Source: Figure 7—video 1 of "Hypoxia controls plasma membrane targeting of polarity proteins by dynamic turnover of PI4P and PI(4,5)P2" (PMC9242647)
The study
The authors use live imaging in Drosophila follicle cells and cultured human cells to study how low oxygen and ATP inhibition relate to the phosphoinositides PI4P and PIP2 at the plasma membrane, and to proteins that bind there by charge.

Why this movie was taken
It tests a genetically encoded ATP sensor in cells deprived of oxygen and then reoxygenated. HEK293 cells transfected with GFP and MaLionR were kept in glucose-free medium for six hours beforehand, then imaged live by confocal microscopy at 37 °C in a sealed dish flushed with an O2/N2 gas mixture or air. Left panel, green: GFP, a control that does not report ATP. Right panel, magenta: MaLionR, a single-colour intensity sensor, brighter when ATP is higher. Both panels show the same field. The printed clock appears to be hr:min:sec and runs from 00:00:00 to about 01:01:25; its text is white in the first frame and blue in the last, with no key given. The time of the gas switch is not stated. No scale bar is visible.

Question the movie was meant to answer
Does the MaLionR signal change during hypoxia and reoxygenation, when, and how does it compare with GFP in the same cell?

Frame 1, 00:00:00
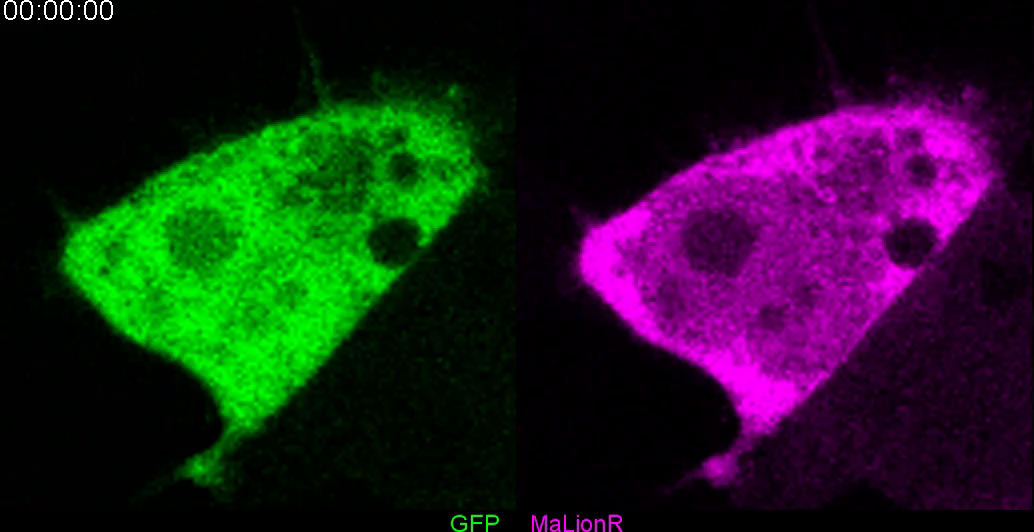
This HEK293 cell makes ATP by glycolysis in the cytosol and oxidative phosphorylation in mitochondria, and spends it on ion pumps, the cytoskeleton and the lipid kinases that maintain PI4P and PIP2 at the plasma membrane. Six hours without glucose should have made it lean on mitochondria burning other fuels, such as amino acids, so oxygen loss should hit its ATP supply hard. MaLionR reports ATP by brightness alone; GFP in the same cell helps separate an ATP change from movement, focus drift or altered cell shape.

At the start the cell appears intact and spread, with thin protrusions and a straight border against a neighbour that expresses the probes only weakly. MaLionR is bright in the peripheral cytoplasm, consistent with ATP still being available, though one intensity gives no concentration. The broad, dimmer central region is probably the nucleus, and the dark round body within it a nucleolus. GFP fills this region nearly as strongly as the cytoplasm, so the larger sensor probably enters the nucleus less readily; the difference need not mean low nuclear ATP. Round compartments near the opposite end exclude both proteins and are probably vacuoles. This is the baseline for later frames; the gas condition cannot be read from it.

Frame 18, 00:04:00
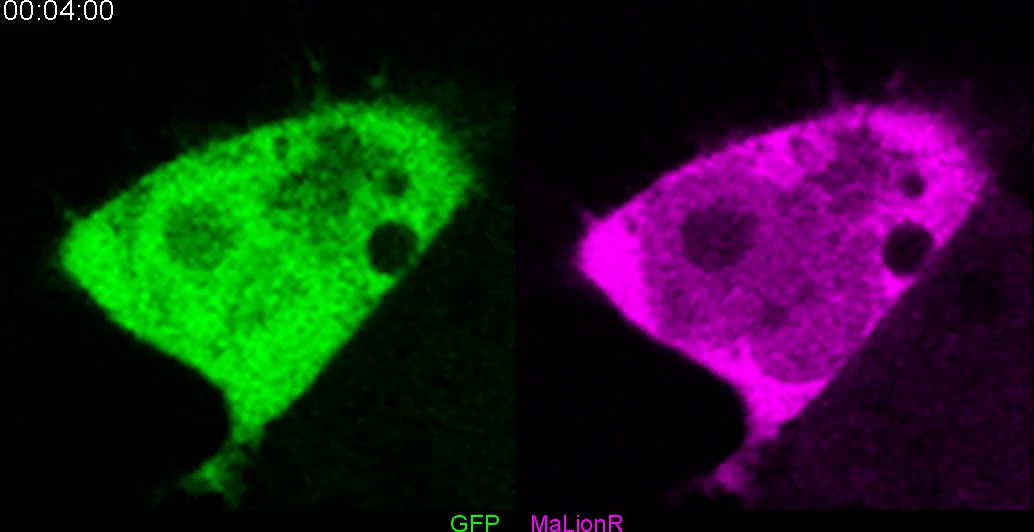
The cell appears to be holding its ATP supply steady: over these four minutes MaLionR stays bright in the cytoplasm and shows no sustained fall in the dimmer nucleus, while GFP is also roughly constant. Either oxygen is still sufficient for mitochondria to meet demand, or consumption and the remaining reserves are still in balance. The brightest cytoplasm may be near the display limit, so a small ATP change there could be hidden.

The nucleus now has a sharper edge in MaLionR, with brighter cytoplasm capping it at the pointed end and near the stalk. This supports the earlier reading that the sensor enters the nucleus poorly. The nucleoli fade in both probes, so a slight shift of the nucleus or focal plane is likelier than a local ATP change.

Near the opposite end, small vacuoles change position and outline while the large one persists, and the fine surface protrusions rearrange. These are probably ordinary membrane traffic and actin turnover, both of which consume ATP.

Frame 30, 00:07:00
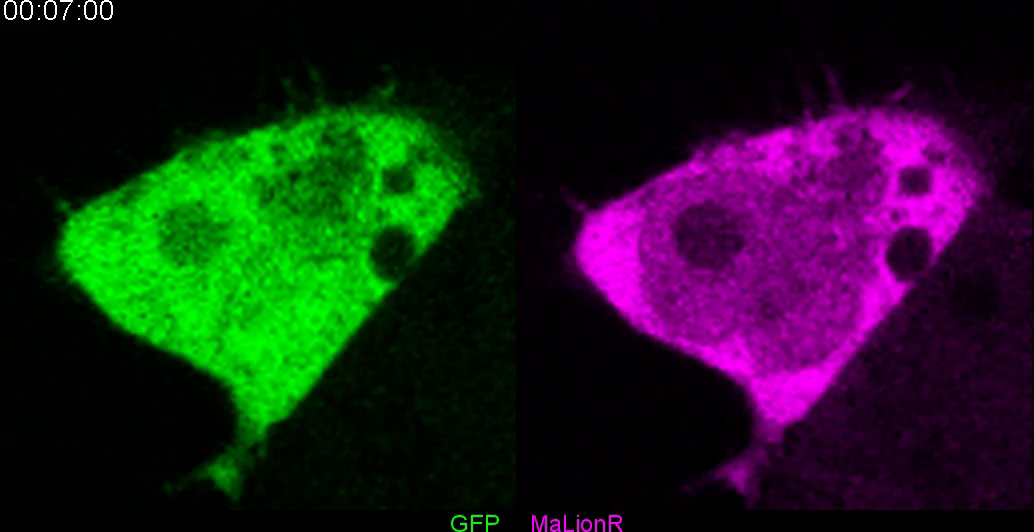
The cell still appears to hold its cytosolic ATP. MaLionR stays bright around the nucleus and in the stalk through minute 7, with no drop beyond its small fluctuations, and GFP is similarly steady. Either oxygen has not yet become limiting or mitochondrial and reserve supply still match demand. The near-saturated cytoplasm could still mask a modest fall, but the dimmer nucleus, which has more room to report one, shows no clear decline either.

The endomembrane system is the active part. The large vacuole beside the neighbour is briefly irregular at minute 5 and round again by minute 6. A second small compartment then lies against the smaller vacuole, and by minute 7 several tiny ones surround the pair. This probably reflects ongoing endosomal traffic, though vesicles drifting into the optical section would look the same. Cytoplasm now forms a continuous rim between nucleus and neighbour, probably from a slight shift of nucleus or focus. Thin, probably actin-based protrusions keep rearranging, consistent with an energized cell.

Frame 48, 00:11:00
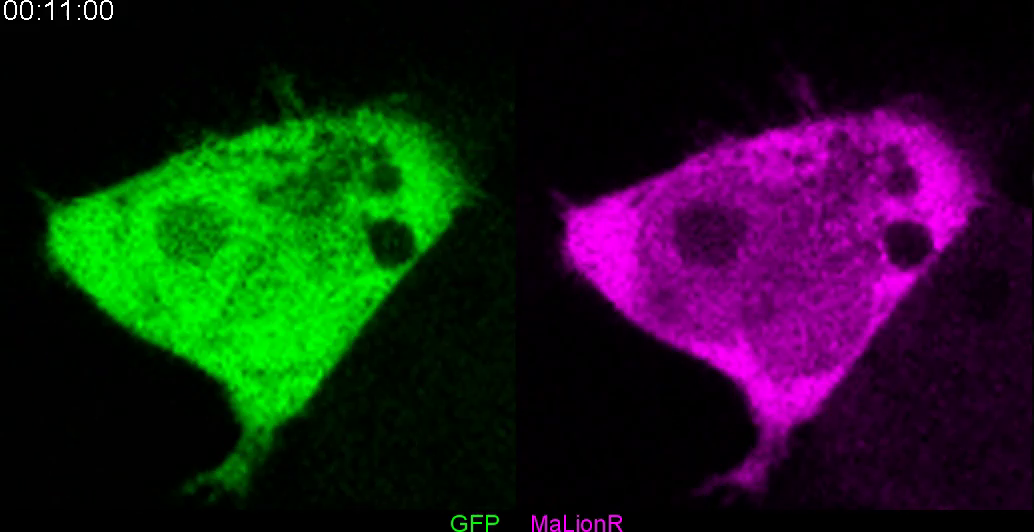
The cell is still holding its ATP through minute 11. MaLionR stays bright in the cytoplasm, and the nucleus, where a fall would show most easily, does not dim; GFP is also steady. So there is still no sign of ATP supply failing, though without the gas-switch time this cannot be called resistance to hypoxia.

The cell edge is also still working. From about minute 10 the pointed end pushes slightly outward and roughens, the corner beside the neighbour puts out fine points, and the stalk becomes a more continuous, cytoplasm-filled process with a splayed foot. This is probably actin-driven spreading, which needs ATP, although a slightly different optical plane could contribute: the nuclear border blurs in MaLionR at the same time.

The smaller vacuole shifts and keeps a companion close by, while the large one stays round. They appear to be docked or moving together, with no clear fusion.

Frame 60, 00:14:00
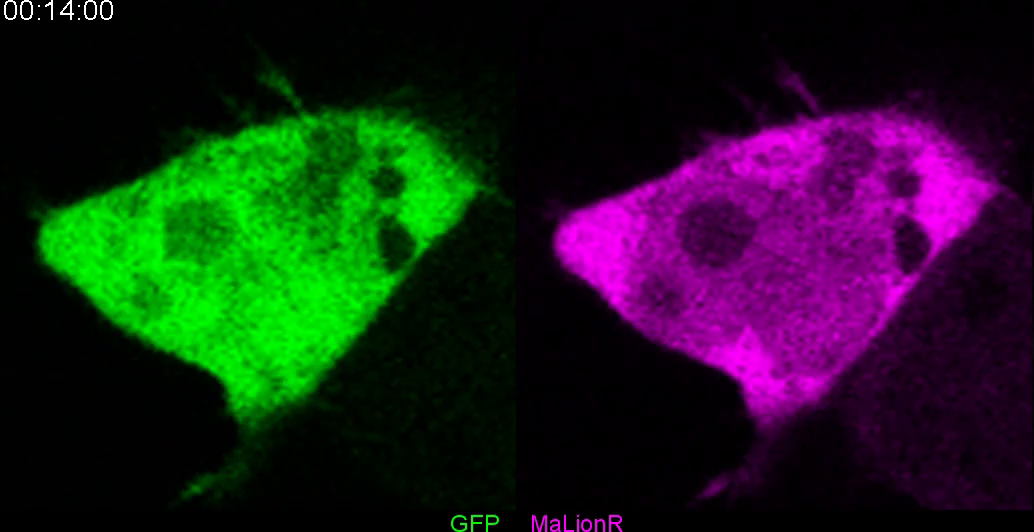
The cell is still keeping its cytosolic ATP up at minute 14. MaLionR remains bright in the cytoplasm, and neither the nucleus nor GFP shows a lasting decline, so oxygen loss, if it has begun, has not outrun supply.

What changes is the cell's mechanics. The stalk that had filled with cytoplasm by minute 11 now thins and dims in both probes, and its splayed foot narrows to a simple tip, so that extension was short-lived. A dark gap also opens between the stalk and the neighbour, probably as the neighbour's edge withdraws. Meanwhile the corner beside the neighbour extends to a sharper point. The matching loss of GFP argues for retraction or a focus change rather than local ATP depletion.

The large vacuole turns angular by minute 13 and is narrowed by minute 14. The cytoplasmic rim beside the nucleus also thins, a wedge of cytoplasm indents the nucleus near the stalk, and a second nucleolus becomes clearer. The nucleus has probably shifted or rotated and may be squeezing the vacuole, though partial emptying or a different optical section could look similar.

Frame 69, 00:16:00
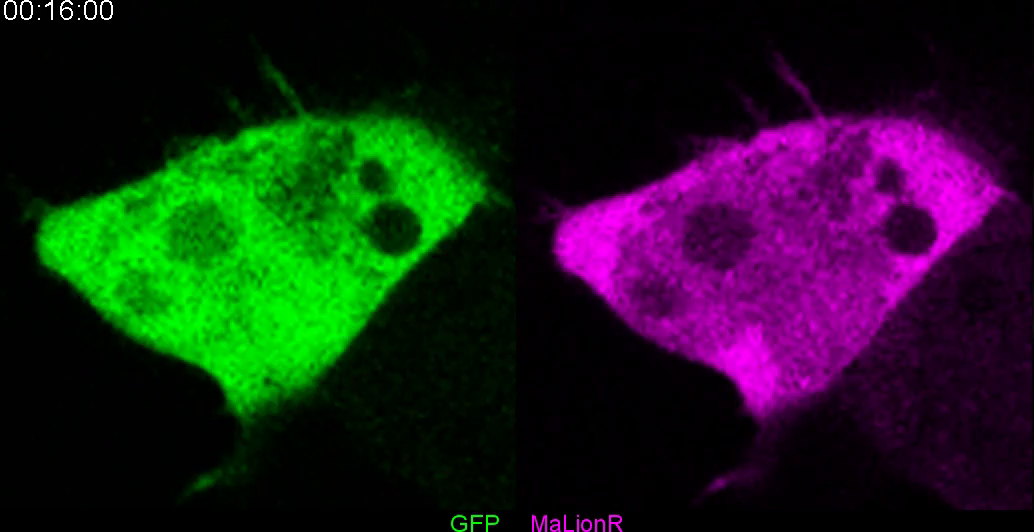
The cell still shows no clear loss of cytosolic ATP at minute 16. MaLionR remains bright at the pointed end, around the vacuoles and at the stalk base, and the nucleus does not fall steadily. The cytoplasm along the free edge looks slightly dimmer and more mottled, but the nuclear border blurs there too, so a shifted optical section is likelier than the start of ATP depletion.

The large vacuole recovers its shape: it is still elongated at minute 15, then round and wider by minute 16, with more cytoplasm separating it from the neighbour. This weakens the idea that it was emptying and favours temporary squeezing or a different section through it. The smaller vacuole is irregular, with a companion, at minute 15, then compact and alone; the companion may have fused or left the plane.

The cytoplasmic wedge near the stalk broadens into a lobe, so the nucleus is probably still shifting or deforming. A thin protrusion on the free edge becomes straighter, consistent with continued actin remodelling.

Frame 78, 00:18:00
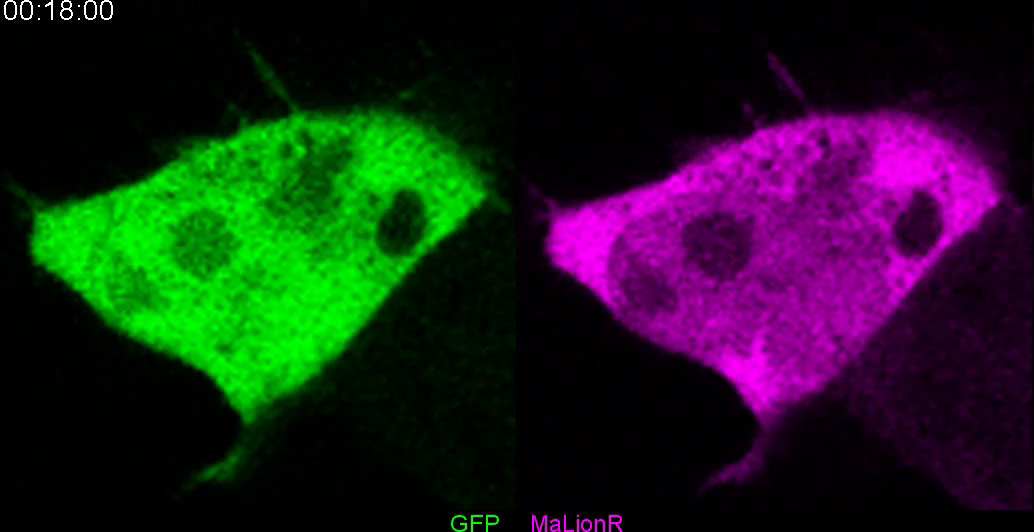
The cell is still holding its cytosolic ATP at minute 18: MaLionR stays bright in the cytoplasm, with no clear fall in the nucleus and GFP similarly steady.

The main event is in the endomembrane system, where the two vacuoles come to overlap. By minute 17 the smaller one is reduced to a bump on the large one, and by minute 18 they share one oval outline, stretched toward where the smaller one had been. The oval keeps a narrower end, so the smaller vacuole has probably slid over or under its partner in the section; fusion, which in other cells uses SNARE proteins that the ATPase NSF must recycle, cannot be excluded from one plane. Cytoplasm fills the vacated space, so the brighter MaLionR patch there probably reflects organelle displacement, not a local ATP rise.

Tiny compartments excluding both probes become clearer along the free edge, probably vesicles. The stalk fills with cytoplasm again, reversing its earlier thinning, while the lobe beside the nucleus narrows, consistent with continued small shifts of nucleus or focus.

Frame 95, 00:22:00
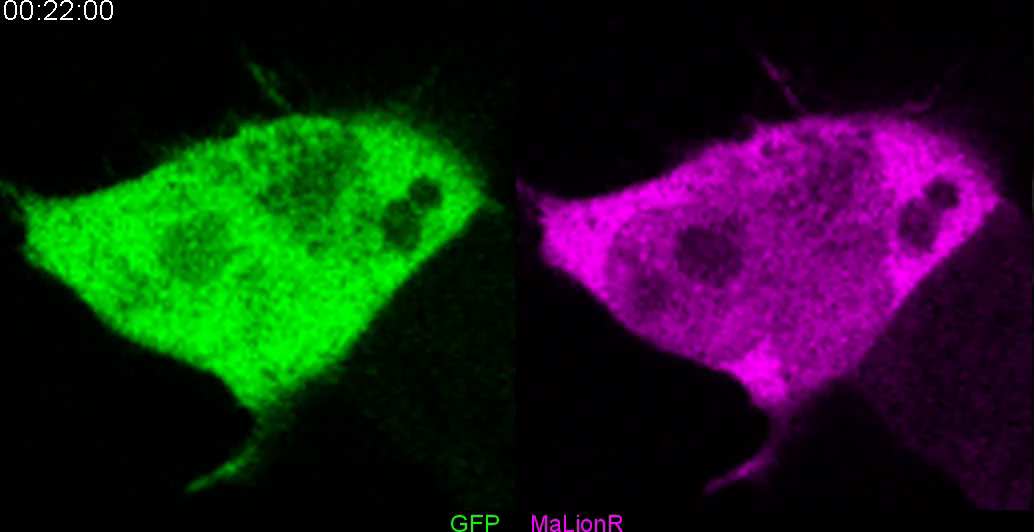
The cell still shows no clear ATP failure at minute 22. The nucleus keeps similar MaLionR brightness, and although the cytoplasm along the free edge looks slightly weaker and more mottled, GFP also becomes grainier and the nuclear border softens. A shifted optical section explains this better than ATP depletion, though a small early fall cannot be excluded.

The two vacuoles remain separate compartments. Two lobes appear at minute 19; at minute 20 they share one outline, but a smaller, darker disc is still visible within it; at minutes 21 and 22 they lie side by side, the smaller one toward the far corner beside the neighbour. Docked vacuoles rolling over each other through the focal plane fit best; fusion followed by fission is possible but less simple. The larger one is now less dark inside, consistent with cytoplasm above or below it entering the section.

The pointed end roughens and pushes slightly outward, while the stalk becomes slimmer and longer where it leaves the body, probably through continued actin remodelling and tension on its attached foot.

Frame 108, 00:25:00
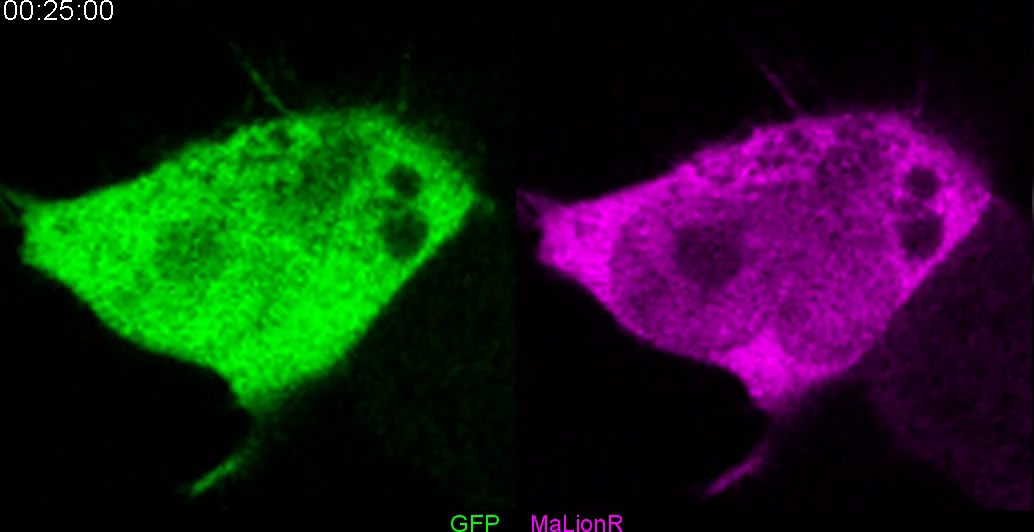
The cell's cytosolic ATP probably begins to fall in this interval. MaLionR averaged over the cell is nearly steady to minute 23, then loses about 6% by minute 25; the loss is seen at the pointed end, in the cytoplasm next to the vacuoles, and slightly in the nucleus. GFP hardly changes over the same two minutes and holds in both cytoplasmic regions, so a focus shift explains little of it. The drop is still small, and one step of this size would not be convincing without the steady period before it.

The two vacuoles clearly keep separate identities. The smaller one swings around its larger partner by minute 23, blurs at minute 24, and by minute 25 a thin bridge of cytoplasm lies between them. This strengthens the docking interpretation over fusion.

Along the free edge, the cytoplasm becomes densely dotted with small compartments that exclude both probes, probably vesicles or other organelles crowding into the section. Near the stalk, the cytoplasmic wedge sharpens beside a rounded nuclear lobe, and a thin rim now separates that lobe from the neighbour, so the nucleus is probably still shifting. Surface protrusions also continue to reorient.

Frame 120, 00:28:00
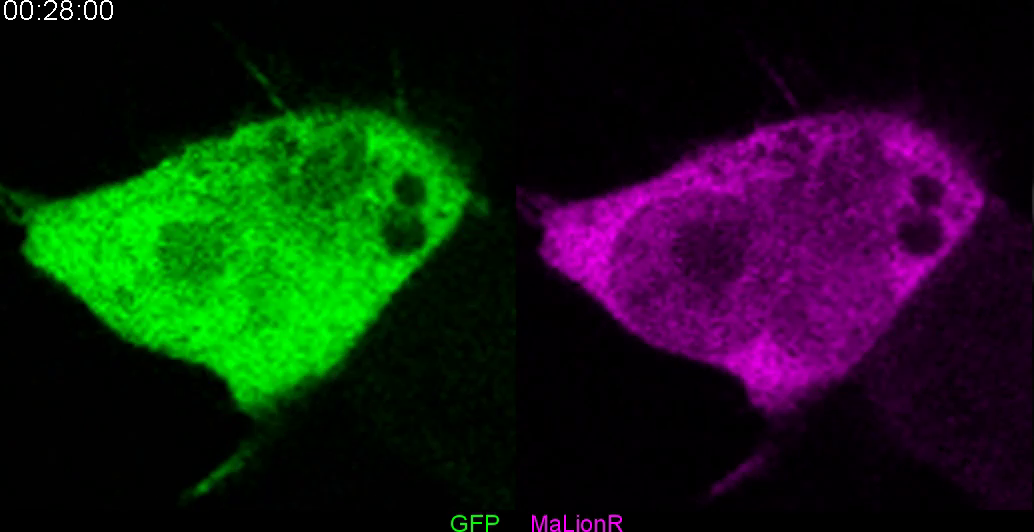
The cell's ATP is now clearly falling. MaLionR weakens progressively from minute 26 to 28, at the pointed end, in the wedge near the stalk, around the vacuoles and also in the nucleus, and is about 18% lower at minute 28 than at minute 25, while GFP stays nearly unchanged. The faint neighbour dims in MaLionR too. A loss this widespread is hard to explain by focus or organelle movement, and it continues the smaller drop of minutes 24 and 25. Probably oxygen has become limiting for mitochondria, and without glucose, glycolysis cannot make up the shortfall. Bleaching fits poorly after such a long steady period. A pH effect is possible but less likely, since MaLion sensors are described as having low pH sensitivity [PMC9221525]. The decline is partial and gives no concentration.

The cell has not collapsed: its outline, stalk and fine protrusions persist in GFP, so the remaining ATP probably still supports its structure. The two vacuoles come back into contact by minute 26 and stay separate compartments, again favouring docking. The nuclear lobe's edge blurs, probably from a small shift in section plus lower sensor contrast.

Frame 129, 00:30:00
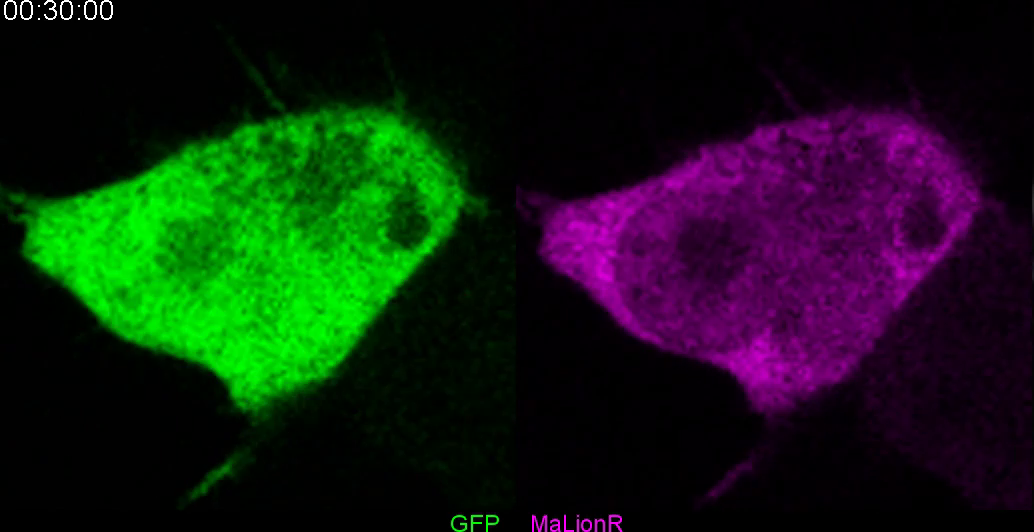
The cell's ATP keeps falling. From minute 28 to 30, MaLionR dims another step at the pointed end, in the wedge near the stalk, along the free edge and across the nucleus, and the weakly expressing neighbour fades too, while GFP stays nearly as bright. The nucleus and cytoplasm fall together, as expected if small, diffusible ATP equilibrates through nuclear pores and the whole cell draws on one shrinking pool. This continued fall strengthens the reading that supply no longer meets demand, probably because mitochondria lack oxygen, although acidification affecting the sensor is not excluded.

The cell's structure lags behind its energy state: the outline, stalk and fine protrusions persist in GFP, so this partial loss has not yet made the cell retract or swell.

The two vacuoles press together into a pear-shaped pair at minute 29, still told apart in GFP, and by minute 30 one less dark oval dominates. Given their earlier separations, the smaller one has more likely moved partly out of the section than fused.

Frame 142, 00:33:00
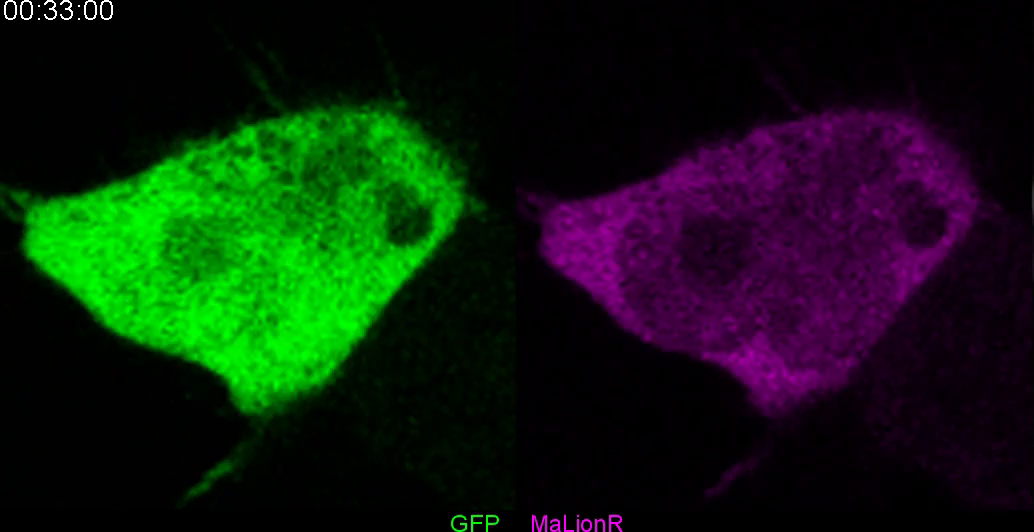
The cell's ATP decline continues with no plateau by minute 33. MaLionR dims at each minute in the nucleus, pointed end and wedge near the stalk, and the neighbour fades further. The stalk is the clearest internal comparison: it stays visible in GFP while its MaLionR signal becomes faint, so the process is still there and the sensor inside it has dimmed. A smooth loss over minutes suggests ATP use slightly outpacing a reduced supply, probably from residual respiration or limited glycolysis, rather than abrupt collapse. The remaining signal need not equal remaining ATP, because a sensor of this type still glows weakly without it, and a pH contribution is still possible.

The outline and fine protrusions barely change, so structure still lags behind energy state. The second vacuolar lobe is visible again at minutes 31 and 32, then the larger vacuole looks rounder and darker at minute 33. This makes fusion at minute 30 less likely and again favours docked vacuoles moving through the section.

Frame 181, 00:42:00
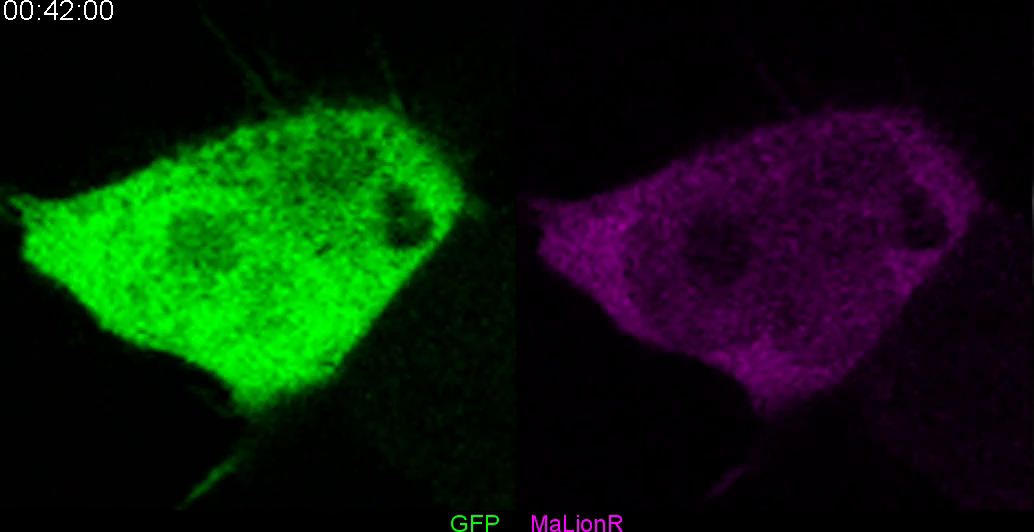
The cell's ATP decline slows and levels off at a low signal. MaLionR keeps dimming through the nucleus, pointed end and wedge near the stalk until about minute 37, then changes little through minute 42 at roughly 35% of its level before the fall, while GFP stays close to constant. The cell may have reached a lower balance, with residual respiration or limited glycolysis matching reduced consumption. Alternatively, the sensor is near its low-ATP floor and would miss a further fall. Nothing yet suggests recovery.

The cell's movement also quiets, inside and at its margin. The two docked vacuoles are both clear by minute 35 and then keep almost the same arrangement, whereas earlier they swung around each other within minutes. The outline, stalk and fine protrusions barely rearrange: over four minutes the margin now shifts only about a quarter to a third as much as before the fall. Less ATP for motors and actin turnover could explain this, although the vacuoles may simply have settled and the cell may have finished spreading. The cell has neither retracted, swollen nor visibly blebbed, so low ATP has not caused structural collapse.

